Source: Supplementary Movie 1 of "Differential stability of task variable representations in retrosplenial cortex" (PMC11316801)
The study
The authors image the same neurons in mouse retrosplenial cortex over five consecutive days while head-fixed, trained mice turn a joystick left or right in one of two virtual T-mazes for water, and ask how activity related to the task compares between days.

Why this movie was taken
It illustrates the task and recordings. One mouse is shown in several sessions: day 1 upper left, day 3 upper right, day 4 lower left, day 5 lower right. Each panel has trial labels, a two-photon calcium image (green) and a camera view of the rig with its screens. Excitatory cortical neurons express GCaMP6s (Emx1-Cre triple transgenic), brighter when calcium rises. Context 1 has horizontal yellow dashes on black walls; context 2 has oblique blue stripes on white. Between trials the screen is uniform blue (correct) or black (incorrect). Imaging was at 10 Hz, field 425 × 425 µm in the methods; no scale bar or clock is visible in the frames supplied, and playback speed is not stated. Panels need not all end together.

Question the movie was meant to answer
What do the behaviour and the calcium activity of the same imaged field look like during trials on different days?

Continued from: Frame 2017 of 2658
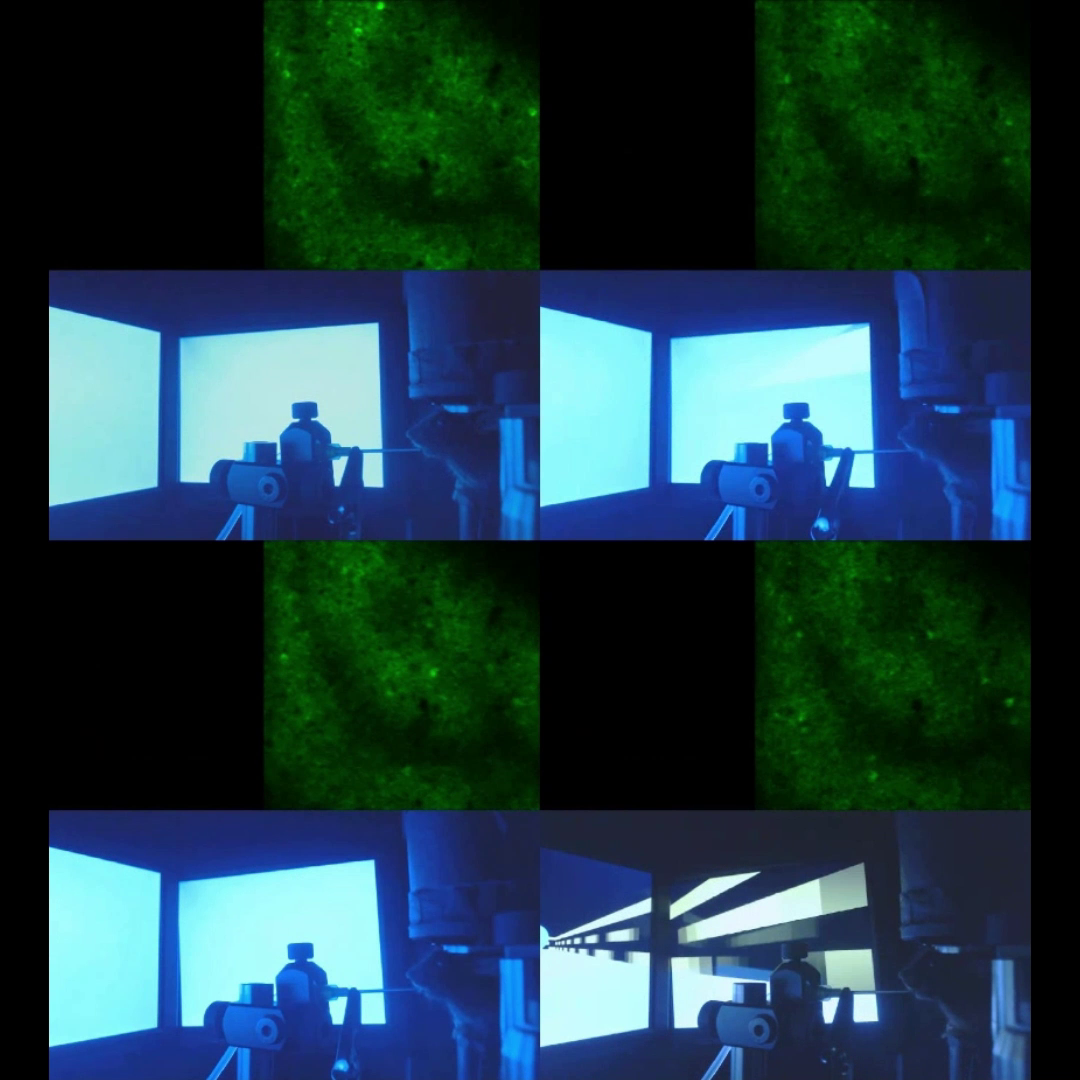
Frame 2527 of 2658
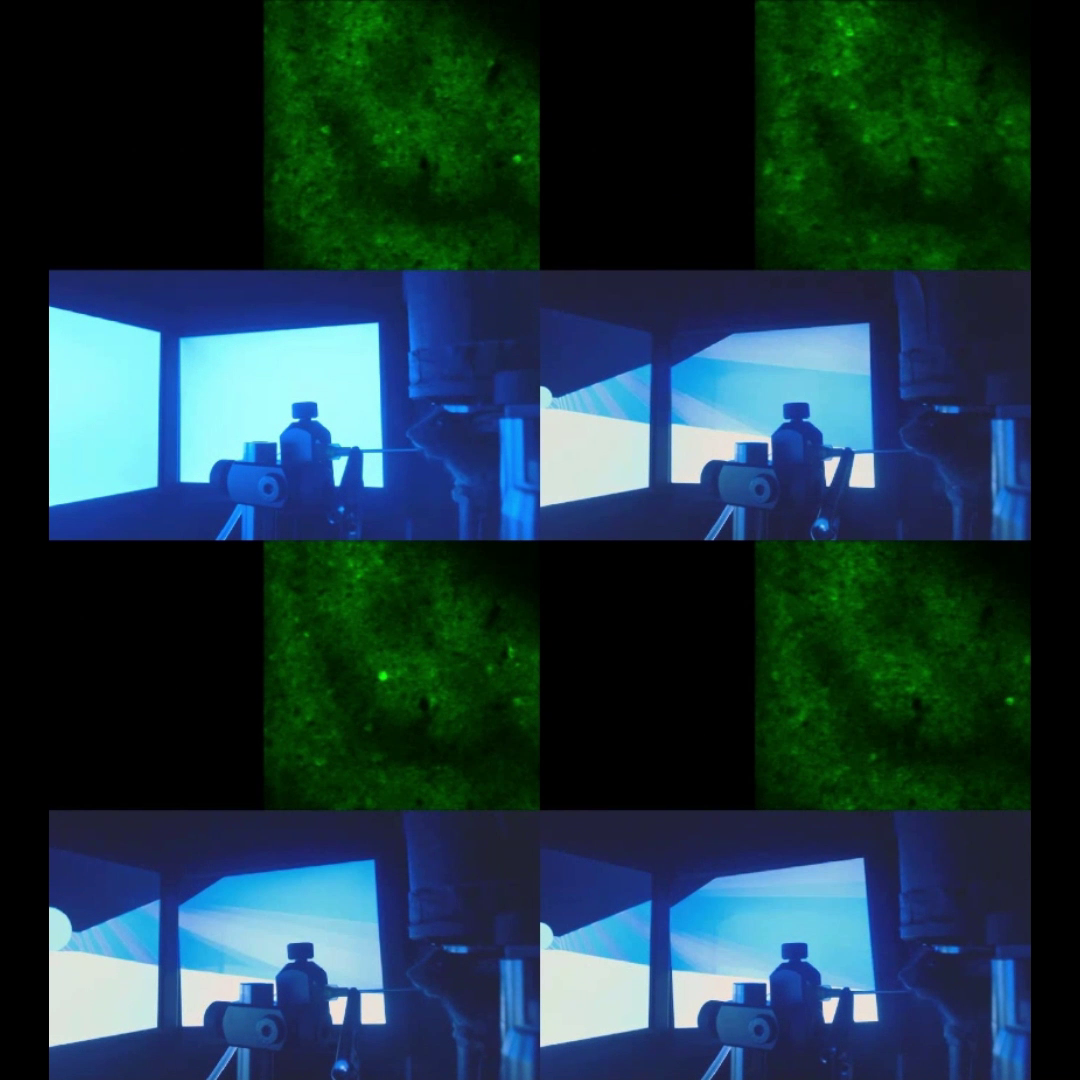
Retrosplenial neurons keep crossing phase boundaries through trials 9 and 10. The gap-side neuron brightens early in the context 1 corridor on day 1 and again under the tenth correct outcome screen; on day 5 it is bright late in the trial 9 outcome and then late in the context 2 run. These rises repeat what it did late in the trial 2 outcome on days 1 and 5: mainly active on the approach, quiet just after the goal, but sometimes active again before the next trial. Visual flow cannot drive that second period, so waiting, anticipation or internal state gain weight.

The day 4 mid-field cell at the outcome cell's position lights strongly partway through the trial 8 outcome and stays lit into the trial 9 corridor. With days 1, 3 and 5 this makes four days on which that position is active in some outcomes, though never all. In trial 10 it rises instead at the end of the corridor and is strongest as the sphere nears, while on day 5 the matching cell is bright early in the corridor. Its timing differs even with context matched.

All four sessions completed trial 9 correctly, and days 3, 4 and 5 now approach the goal in context 2. On day 5 a near-top cell flares briefly around the turn; on day 3 cells from mid-field to the upper part of the field are active in the arm.

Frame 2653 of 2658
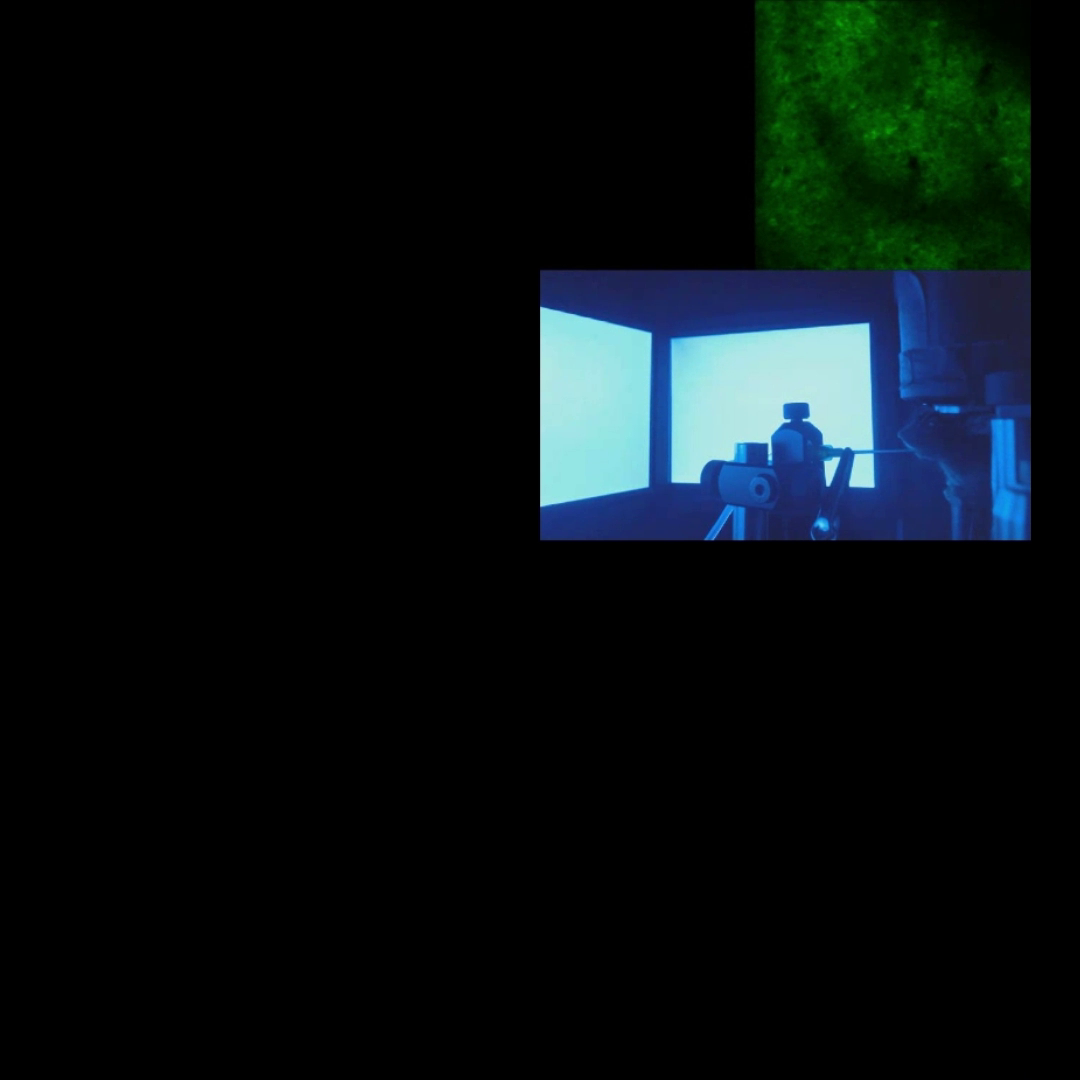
Some retrosplenial neurons active on the goal approach quieten as the mouse completes a tenth correct trial on days 3, 4 and 5, matching day 1. On day 4 the strong mid-field cell is still bright as the screen changes, then falls to about half while the view is constant. This points to firing around goal arrival, with continued firing or slow GCaMP6s decay carrying signal into the outcome. The day 4 cell beside the gap, which lit up at the context 2 outcome of trial 6, is moderately bright again. On day 3 a mid-field cell stays lit well into the outcome and a cell between the gap and its nearest border appears after it starts, at the position that was active around the turn or goal arm on days 4 and 5. On day 5 the gap-side neuron fades and several scattered cells brighten late, none at the day 4 mid-field cell's position.

The panels go dark because each recording ends, not because the neurons fall silent. Every trial shown was correct while individual cells varied, but the image changes abruptly at several changeovers, so the trials need not be consecutive and errors may have been left out. Telling day-to-day retuning from trial-to-trial variability needs registered cells averaged over many trials, and without errors here, reward cannot be separated from choice or movement.

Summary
Excitatory neurons in mouse retrosplenial cortex are active in sparse, changing groups while the animal uses wall patterns to choose a joystick turn for water. Firing admits calcium and brightens GCaMP6s, which fades slowly. Each session shows ten trials, starting in context 1 and then mixing both mazes, and every trial ends on the correct-outcome screen. The corridor passes at the same rate in all 40 trials; in the trials where the paw was followed, it rests on the joystick and moves at the turn, so forward travel looks automatic. The goal sphere usually swings in from opposite sides in the two mazes, so context and choice go together. Different cells brighten in the corridor, at the turn, in the goal arm and during the outcome (frames 127, 1519 and 1777). These sequences repeat only loosely, with neighbouring cells often filling the same phase (frames 619 and 1849). The clearest exception is the gap-side neuron, active on the approach and quiet soon after the goal on all four days, with occasional late-outcome firing (frames 511 and 2527). The final darkness is the end of each recording, not neural silence.

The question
The movie answers the question largely. On all four days the mouse is carried down the corridor, turns, reaches the goal and sees the correct-outcome screen, in both mazes. The imaged fields align closely, so many cells can be followed. Phase patterns from five trials correlate at about 0.42 to 0.57 within a day and 0.29 to 0.39 between days, so part of the activity recurs and part does not. Positions between clear cells also give about 0.2 to 0.27 between days, so some of the recurrence is neuropil or unresolved cells. Ten trials cannot separate retuning from trial-to-trial variability. At 14 of 36 changeovers the calcium image is unrelated across the cut, so time was probably skipped and shown trials may be selected. Without errors, reward cannot be separated from choice or movement, nor context from choice.

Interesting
The gap-side neuron peaks between trial start and goal in every trial shown, in both mazes, and is usually near rest early in the outcome. On day 5 it stays lit through a long wait at the end wall with a nearly fixed view and still paw, fading around the turn (between frames 619 and 775). It may signal approach to the choice rather than visual flow. I am fairly sure of its phase and moderately sure it is one cell on all days. Models using position, joystick, licking and pupil size over many trials would test this.

One mid-field position lights up late in some outcomes on every day (for example day 3 at frame 1279, day 5 at frame 1351), though not in most, and sometimes at the turn or in the corridor. Consumption, waiting or anticipation could drive it. My confidence is low to moderate. Varying reward delay, omitting reward and tracking licks would separate these.

The mouse waits longest at the junction on day 3 trial 6 and day 5 trial 3, both in context 2 after another context 2 trial as shown. Hesitation is therefore not tied simply to a maze switch. On day 1 the unusual first context 2 turn is an overshoot that hardly lengthens the trial. It may be lapsing attention or a slow decision. My confidence is low, as there are two cases and cuts. Joystick traces, pupil size and errors across complete sessions would tell.

